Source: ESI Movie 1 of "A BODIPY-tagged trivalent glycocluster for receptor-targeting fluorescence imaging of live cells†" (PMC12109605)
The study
The authors made a fluorescent probe carrying three galactose units, Gal3-BODIPY, designed to bind the asialoglycoprotein receptor (ASGPr), a receptor known from hepatocytes. They test how the probe behaves in live cultured cells with different ASGPr levels.

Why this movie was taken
To follow the probe in live HepG2 human hepatoma cells by STED super-resolution microscopy. Cells were pre-incubated with the lysosome tracker Ly-Red-BODIPY (red), then treated with Gal3-BODIPY (green); overlap of the two looks yellow to orange. Single merged panel, no clock or scale bar visible in the frames supplied. The text gives imaging every 30 s for 300 s, but the file has 128 frames (about 108 distinct), so the real time per frame is unsure.

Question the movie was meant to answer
Where is the green probe signal over time in these cells, and how does its position compare with that of the red lysosome tracker?

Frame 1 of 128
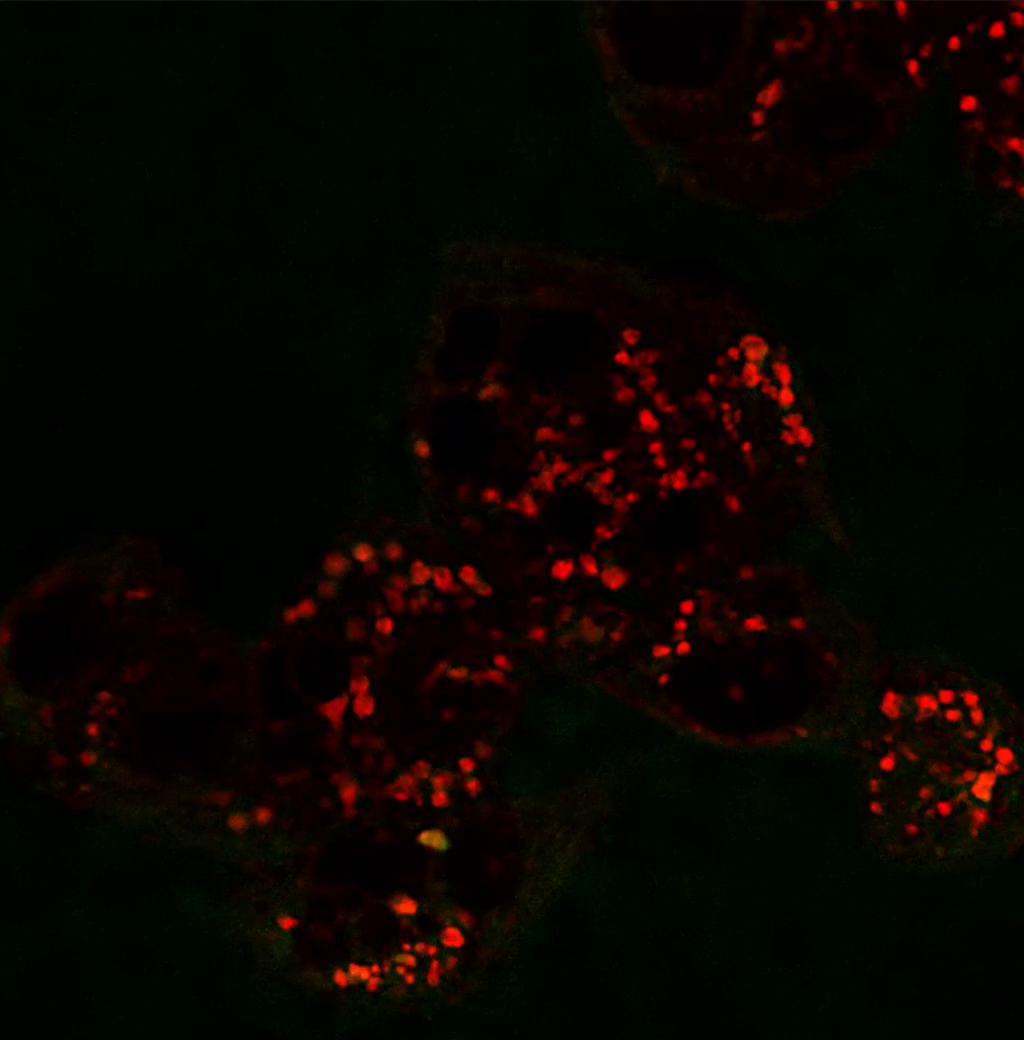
These HepG2 hepatoma cells still carry the hepatocyte's galactose-uptake machinery. In hepatocytes, ASGPr at the surface binds clustered terminal galactose or GalNAc, enters through clathrin-coated pits, releases its ligand in acidifying endosomes and recycles, while the ligand goes on to lysosomes. Three galactoses on one molecule should bind several receptor sites together; early trivalent galactose clusters bound up to about 100-fold better than single sugars (PMC9940626). The experiment asks whether Gal3-BODIPY follows this route, and whether it reaches compartments holding Ly-Red-BODIPY.

At this point the cells have a well-loaded lysosomal system but little internalised probe. Ly-Red-BODIPY fills many separate puncta, clustered around the dark, tracker-excluding nuclei and, in some cells, toward the periphery, as expected for acidic late endosomes and lysosomes. A weak tracker haze in the cytoplasm is probably dye outside lysosomes. Gal3-BODIPY is faint in the cell-free spaces, probably probe in the medium, and the interior of the central cell excludes it. The rightmost and lower cells are slightly ahead, with a weak probe haze and some signal in their puncta. One bright body in the lower cell group carries both signals. These may be early uptake or autofluorescent lipofuscin. Tracker bleed-through is unlikely to explain them, because bright tracker puncta in the central cell give almost no probe signal.

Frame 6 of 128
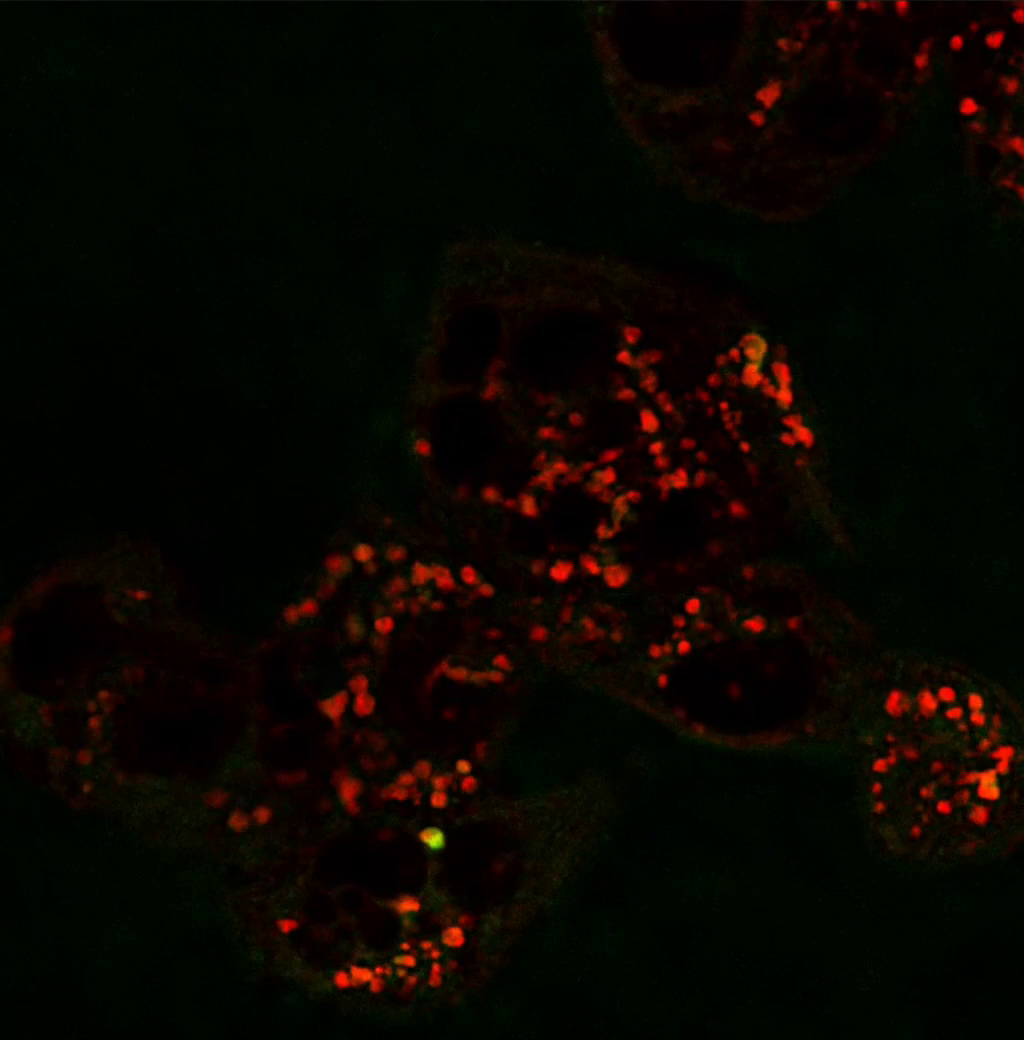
Gal3-BODIPY is beginning to enter the cells. Most Ly-Red-BODIPY puncta gain a little of it, about threefold on average in the central cell from almost nothing, and a few compartments gain much more. The body in the lower cell is now strongly probe-rich beside a tracker-richer part, a large vesicle at the edge of the central cell shows a mixed-signal rim, and short irregular structures beside a nucleus in that group carry new probe signal. A faint probe haze also strengthens in parts of the cytoplasm, while nuclei remain dark.

Early endosomes delivering cargo faster to some late endosomes and lysosomes than to others would produce this pattern, and the rim may be probe near the limiting membrane. The changing probe-to-tracker balance makes constant bleed-through or lipofuscin less likely in the bright body, though movement into focus could contribute. Tracker puncta shift only slightly and keep their brightness, so the lysosomal population is otherwise stable. Receptor dependence remains untested here.

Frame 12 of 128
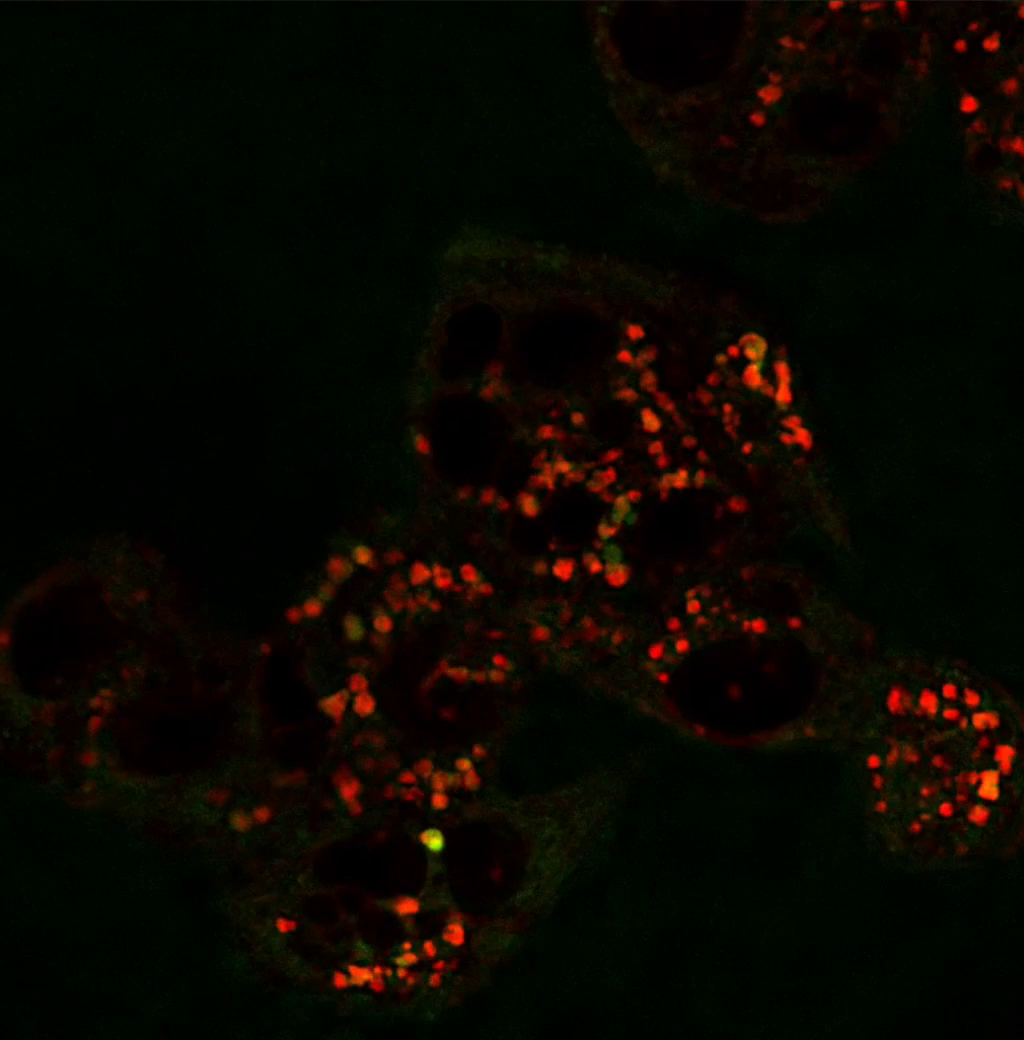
Gal3-BODIPY is now building up in compartments that hold little Ly-Red-BODIPY, so its uptake is not confined to tracker-rich lysosomes. In the central cell, the irregular structures beside a nucleus have gained probe, and rounded, probe-dominated bodies now lie next to them among tracker-filled puncta. A similar body has become clearer in the neighbouring group to the left. These could be endosomes that have not yet fused with lysosomes. They could also be lipid droplets, common in hepatoma cells, if the BODIPY group partitions into them.

Several tracker puncta also shift toward a mixed signal, consistent with some probe reaching lysosomes, while many others stay nearly probe-free. The cytoplasmic and marginal haze strengthens while nuclei stay dark, which fits probe in small unresolved vesicles or internal membranes. The cells look static until a single step at the end, probably because one image was held, so this need not be a sudden burst of uptake.

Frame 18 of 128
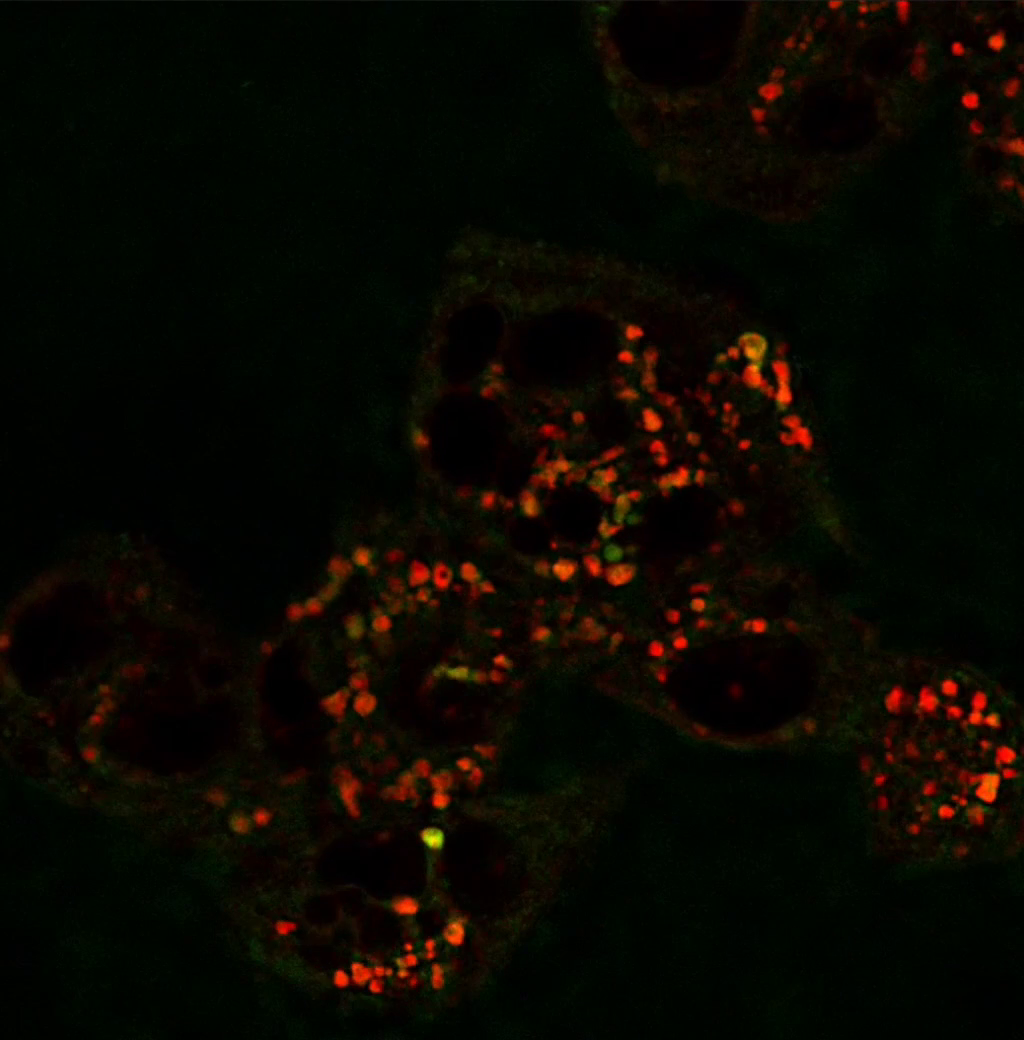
Gal3-BODIPY is entering more of the compartments that already hold Ly-Red-BODIPY. Beside a nucleus in the group left of the central cell, a short elongated structure that was mostly tracker now carries a strong share of probe. Several puncta next to the central cell's probe-rich bodies also shift toward a mixed signal. Endosomes fusing with, or briefly contacting, lysosomes could do this, but a probe-loaded compartment moving into the plane would look the same.

One rounded body there remains probe-dominated and is now sharper, so the two dyes have not equilibrated. The large vesicle at that cell's edge keeps a mixed rim around a dimmer interior, which fits probe near its membrane. In the rightmost cell tracker puncta stay strongly tracker-rich and gain no probe over this interval.

The cytoplasmic haze keeps rising in most cells, most clearly in the central cell and the left group, which fits continued filling of small unresolved vesicles or membranes; the lower and rightmost cells hardly change. All this comes with one new image after a held one, so its course within the interval is not visible.

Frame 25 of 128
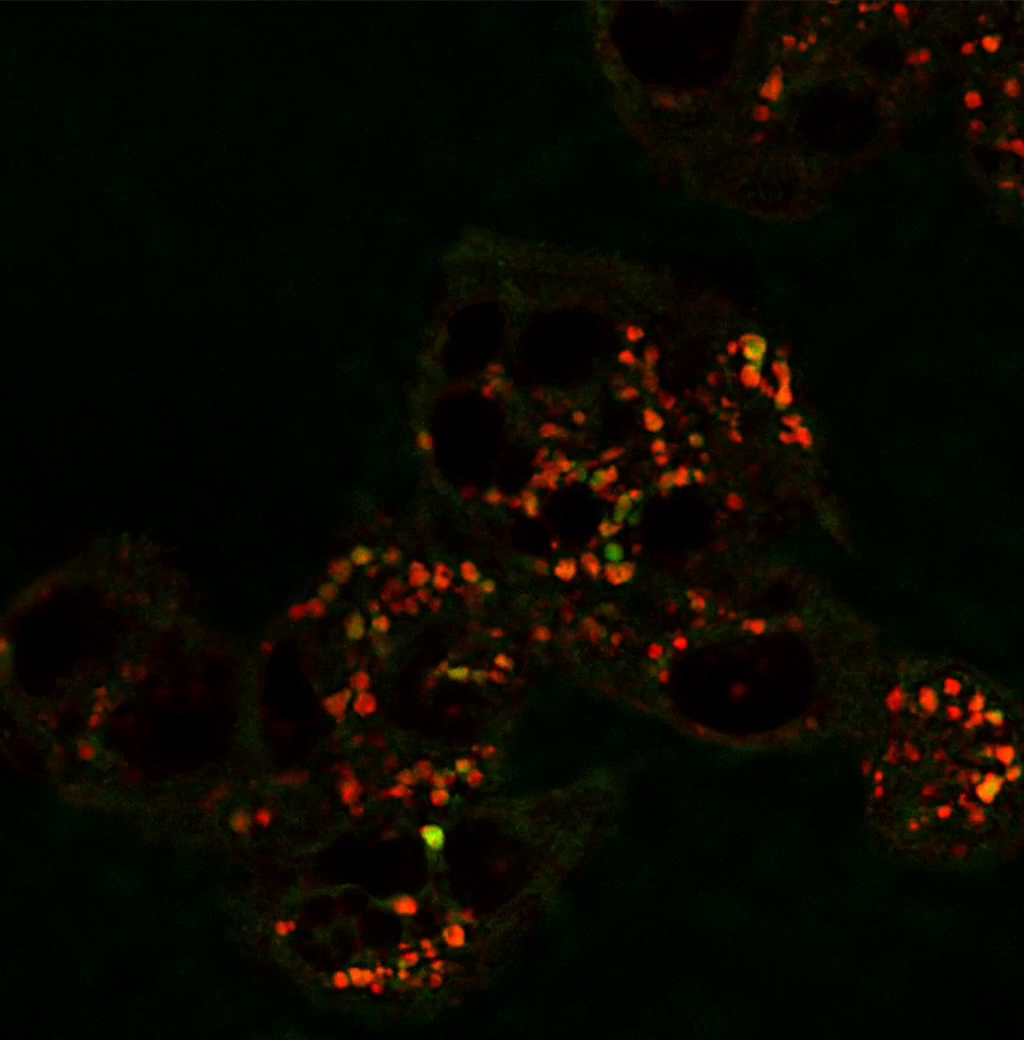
Gal3-BODIPY steps up in the rightmost cell's lysosomes, the largest single gain this cell has shown. Its puncta already carried some probe at the start but had gained slowly; now several Ly-Red-BODIPY puncta take on a mixed signal, most clearly a large body near its outer edge, and its cytoplasmic probe haze rises slightly. In the leftmost cell a punctum at the outer margin also appears with a strong share of probe. Cells in this culture therefore seem to load on different courses, perhaps because surface receptor number or endocytic rate differs between them.

The shared body in the lower cell gains a still higher share of probe, and the large vesicle at the central cell's edge now looks more filled than rimmed. Probe entering the lumen could explain that, but so could a different optical section through the vesicle. Tracker dimming in the shared body contributes to its share, but the probe-dominated body beside the central cell's nucleus is clearly brighter in probe, which tracker loss cannot explain.

Many tracker puncta remain poor in probe. The change again arrives with one new image, so its course within the interval is unknown.

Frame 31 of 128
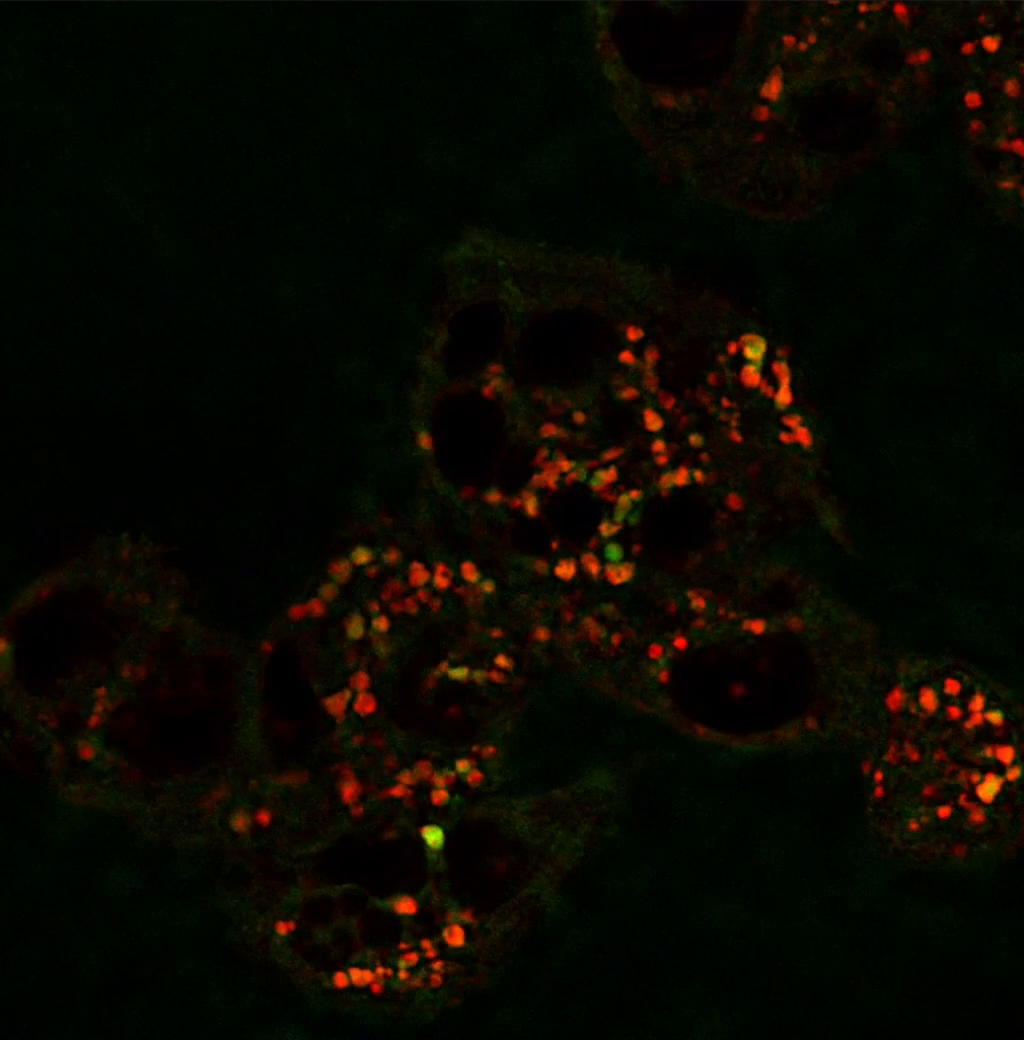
The cells show no resolvable change over this interval: every compartment keeps its place and its balance of Gal3-BODIPY to Ly-Red-BODIPY. This is most likely one image held across several frames. In living cells, lysosomes and endosomes normally jostle or travel along microtubules within seconds, so stillness down to the smallest puncta should not be read as halted transport, saturated receptors or a plateau in uptake.

The held state still shows three kinds of compartment side by side: the probe-dominated body beside the central cell's nucleus, mixed bodies such as the large vesicle at that cell's edge, and many tracker puncta with little probe. Probe has therefore reached part of the lysosomal system, but its distribution remains uneven. This image cannot tell whether the probe-dominated body is an endosome yet to fuse with a lysosome or a lipid droplet holding BODIPY.

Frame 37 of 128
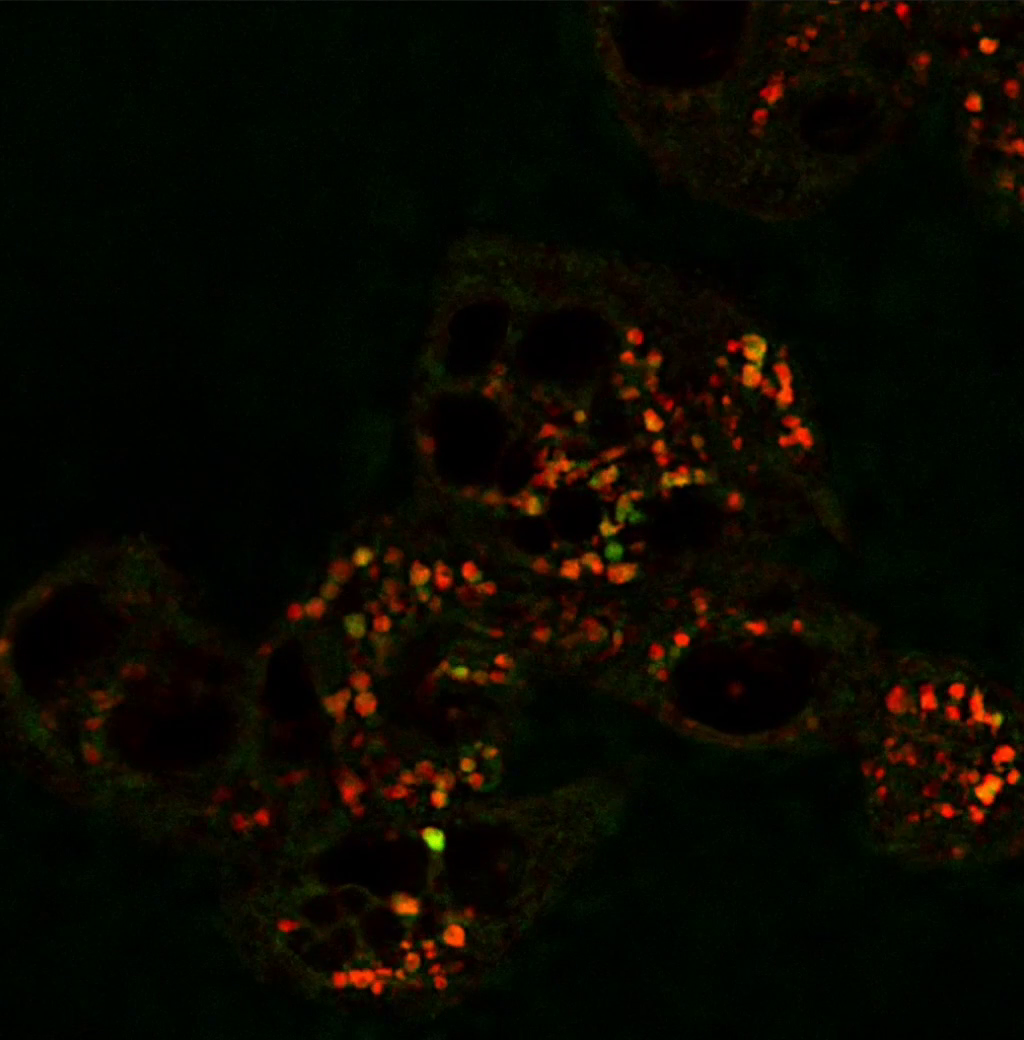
Gal3-BODIPY gains further ground in the lysosomal system, mainly in the central cell, where several Ly-Red-BODIPY puncta around the dark rounded areas turn more mixed and the irregular structures there become richer in probe. The probe-dominated body beside them stays distinct, so transfer between compartments is still incomplete. In the group to the left, small probe-bearing vesicles appear among the tracker puncta near the cell's edge. These could be endosomes arriving from the surface, or vesicles entering the focal plane.

Tracker puncta in the rightmost cell have rearranged, with little further gain of probe. Lysosomal motion or a small focus change could explain this. Everything shifts in one step and then holds, so no rate can be taken from it.

In the lower cell, clustered round compartments with thin outlines exclude both dyes. If these are lipid droplets, they argue against simple BODIPY partitioning, but they may be watery vacuoles. Some of the central cell's dark areas, which I called nuclei, may likewise be vacuoles.

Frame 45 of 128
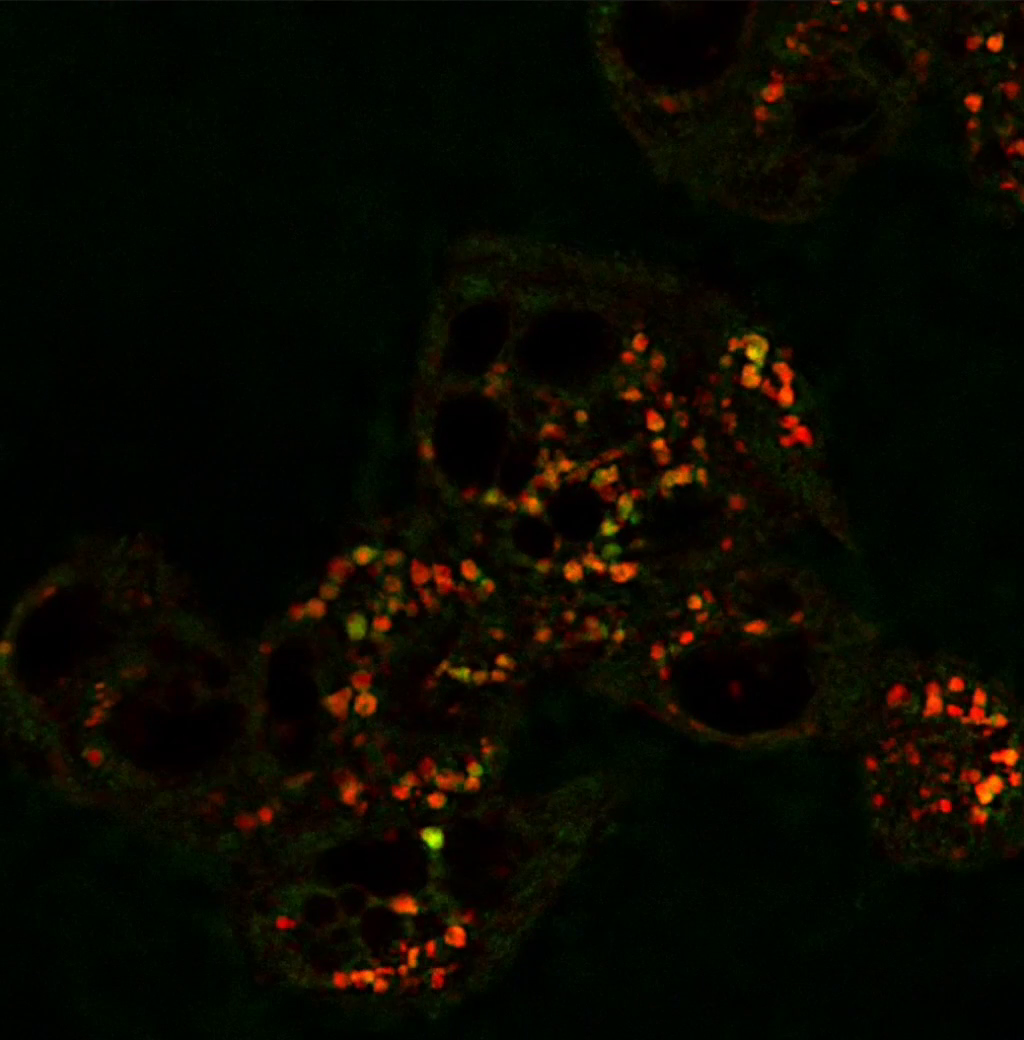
Gal3-BODIPY continues to spread into Ly-Red-BODIPY compartments, mostly in the central cell and the group to its left. More tracker puncta around the central cell's dark areas are now mixed, the large vesicle at its edge is richer in probe, and a rounded body in the left group has gained probe too. Continued delivery through endosomes that fuse with or contact lysosomes fits this, though tracker loss could contribute.

The probe-dominated body beside these puncta dims at the end of the interval. It could be passing cargo to its neighbours, but no fusion is visible, and a shift in focus is at least as likely because nearby outlines and puncta change together. A body beside the lower cell's vacuole-like compartments also becomes more tracker-dominated, so individual compartments do not load steadily.

The rightmost cell's lysosomes mainly rearrange and remain tracker-rich. Two sharply rounded dark areas in the central cell exclude both dyes and now look more like vacuoles than nuclei.

